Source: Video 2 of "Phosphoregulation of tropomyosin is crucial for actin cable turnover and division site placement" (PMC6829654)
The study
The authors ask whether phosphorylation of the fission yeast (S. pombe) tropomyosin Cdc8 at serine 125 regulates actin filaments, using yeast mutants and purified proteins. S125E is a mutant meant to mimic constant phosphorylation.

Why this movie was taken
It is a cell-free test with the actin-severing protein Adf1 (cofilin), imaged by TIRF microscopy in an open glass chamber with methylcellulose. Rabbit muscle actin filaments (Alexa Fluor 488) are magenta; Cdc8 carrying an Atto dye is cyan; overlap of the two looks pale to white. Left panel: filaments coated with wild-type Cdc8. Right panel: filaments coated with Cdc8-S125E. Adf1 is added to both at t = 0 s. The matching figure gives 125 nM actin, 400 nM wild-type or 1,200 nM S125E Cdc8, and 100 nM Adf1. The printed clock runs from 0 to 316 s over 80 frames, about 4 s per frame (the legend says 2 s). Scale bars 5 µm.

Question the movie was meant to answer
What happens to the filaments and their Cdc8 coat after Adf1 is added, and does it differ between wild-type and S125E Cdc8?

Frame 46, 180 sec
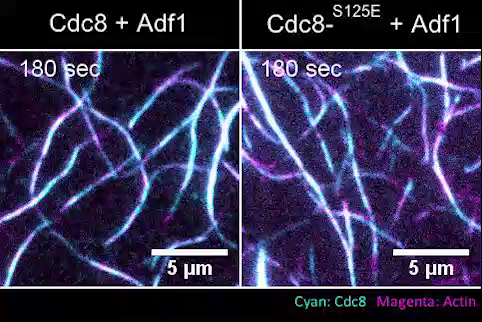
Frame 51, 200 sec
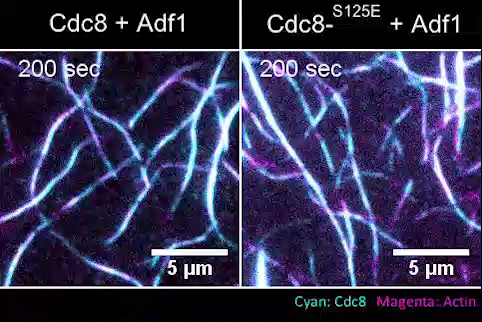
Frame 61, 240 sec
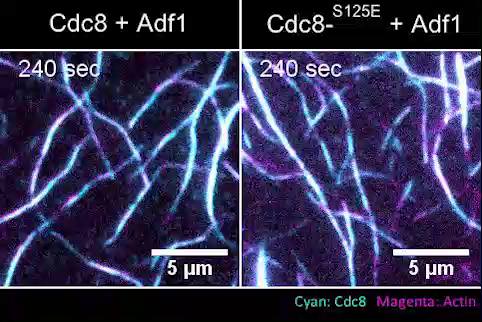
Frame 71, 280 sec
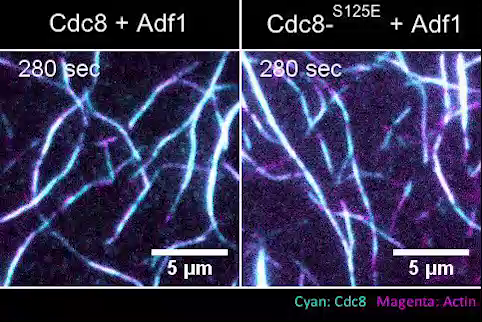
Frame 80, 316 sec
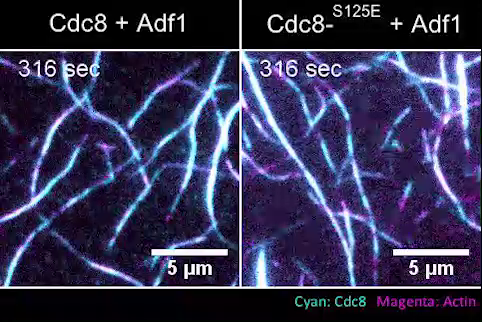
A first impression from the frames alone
Freed wild-type actin piece behaves like a jointed arm, with a sharp actin-rich elbow that touches a neighbour more than once. Seen: after the cut, the lower piece stands up from the diagonal and its Cdc8-poor end turns at close to a right angle. The end spans to the neighbouring Cdc8-rich filament at about 276 s, looks like a short hook at 280 s, spans again at about 288 s, and is a hook again from 296 to 316 s. Established: bare actin is stiff over micrometres, whereas cofilin-decorated actin is more compliant and cofilin/bare boundaries are weak points. Inference: the elbow may be an Adf1-bound or partly broken hinge that has not parted, and the end may bind its neighbour reversibly under methylcellulose crowding. The alternative is that the hook is the cut upper segment caught at the tip, so two filaments rather than one.

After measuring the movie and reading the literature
The actin "elbow" is probably two touching filaments
In the one event seen, what looked like a freed actin filament bending at a sharp elbow is best explained as two pieces: the upper cut end loses a stretch in the very step the "forearm" appears, and the forearm then lies across the tip of the lower piece as a T.

Adf1 carries no label here and there is no matched run without it, so whether Adf1 sat at the bend, or made the second break, cannot be tested. What can be tested is whether the jointed arm is one filament. In the single event available, it probably is not.

A long, Cdc8-poor filament breaks at 244-248 s, leaving an upper stub and a lower piece. The lower piece, 1.9-2.3 µm long, swings right and stands up at 272 s. The upright leg, about 2.1 µm, already uses up that length, so the "forearm" of 1.3-1.6 µm needs another source.

The upper stub supplies one. It is steady at 2.5-2.8 µm for six frames, then drops to 1.4 µm in the step the forearm appears, at both thresholds used. The forearm's Cdc8/actin ratio (mostly 0.73-1.01) is nearer the lost end (0.90-1.16) than the lower piece (1.5-1.7). In both fresh keyframes that show it, at 280 and 300 s, signal lies on both sides of the leg's tip: 195/258 against 115 for empty background, and 157/194 against 100. A filament's own end would not do this.

Some measurements do not help. At 272-276 s and 288-292 s the forearm looks joined to the leg, with little or no signal beyond it. Actin in the forearm varies (3,800-9,800 against 6,300-8,100 in the lost end), and two ratios fall outside the donor's range. The neighbour reads up to 0.5 µm shorter afterwards at one threshold, not enough to supply the forearm. A brief sideways swing of the stub is not excluded.

The repeated touching is then a loose fragment moving between neighbours; the second contact rests on predicted frames. The long final hook is about two looks, since frames 76-80 are near copies.

Each of two other movies has one look-alike without Adf1. In Video 1 a corner of 69-111 degrees lasts through seven of seven sampled frames, but a small spur suggests it too may be two filaments. In Video 3 a short piece lands on a filament and stays as a T. Methylcellulose above about 0.2% bundles actin and these chambers hold 0.5%, so lingering contact is unsurprising; that link is inference.

The paper reports severing and shortening, not this geometry. Adf1 severing with the same proteins is published. What remains is one severed fragment resting on another: about 90% for two filaments, about 80% that the second is the lost stub end.

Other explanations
1. One filament with an Adf1-bound or half-broken hinge (about 5%). For: near-right angle and apparent continuity at 272-276 s. Against: the lower piece is too short by about 1.5 µm; arms on both sides of the tip; the stub loss is unexplained. Hinge occupancy untested.
2. The bar is the neighbour's Cdc8-poor tip (about 4%). For: that tip reached across earlier, joins the bar at 272 s, and at the lower threshold the neighbour reads 3.27 µm (end of the measuring line) before and 2.7-2.9 µm after, a drop of up to 0.5 µm. Against: at the higher threshold it reads 2.5-3.3 before and 2.7-2.9 after; neither is a 1.3-1.6 µm loss, and the tip is present while the bar is away.
3. The stub swung aside rather than broke. At frames 69-70 signal rises towards the neighbour (110-120 deg: 139 and 166, from 88 and 59), back to 82-85 at frame 71. This may be the fragment or the neighbour's tip; a brief swing is not excluded, but it would leave the bar unexplained.
4. Compression ghost or growth (about 1%). The bar is in fresh keyframes 71 and 76; growing 1.5 µm in 4 s needs about 140 subunits/s, far above what 125 nM actin allows (inference from established rates).

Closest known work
Nearest: PMC5404920 (opened). Same: fission yeast Adf1 and Cdc8, TIRF, 0.5% methylcellulose; Adf1 severs at edges of Adf1-bound regions and Cdc8 inhibits Adf1 binding. Differs: labelled Adf1 mutant; no elbow or fragment-contact claim in the passages read. Left as new: nothing of substance, only one example of a fragment resting on another.
PMC2443286 (opened): methylcellulose above about 0.2% bundles F-actin (bulk, 9.5 µM).
PMC10111394 (opened): review; cofilin-saturated filaments are more flexible; bears only on the rejected hinge.
PMC7411518 (opened): follow-up on phospho-S125 binding; no severing dynamics in passages read.
PMC9252579 (search abstract only): model of severing and annealing in lamellipodia.

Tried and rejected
Line fits of bar angle before 272 s lock onto the stub, and stub fits after frame 75 lock onto the bar; both ignored. Half-maximum bar length was spoiled by crossing with the leg. Automatic leg length while the piece lies on the diagonal (frames 64-68, 0.7-1.2 µm) is not a filament length. The neighbour length is capped by the measuring line (3.27 µm). Actin conservation is too rough to use as proof. Video 3 actin-alone panel looked at, not measured. First script failed on a missing module.

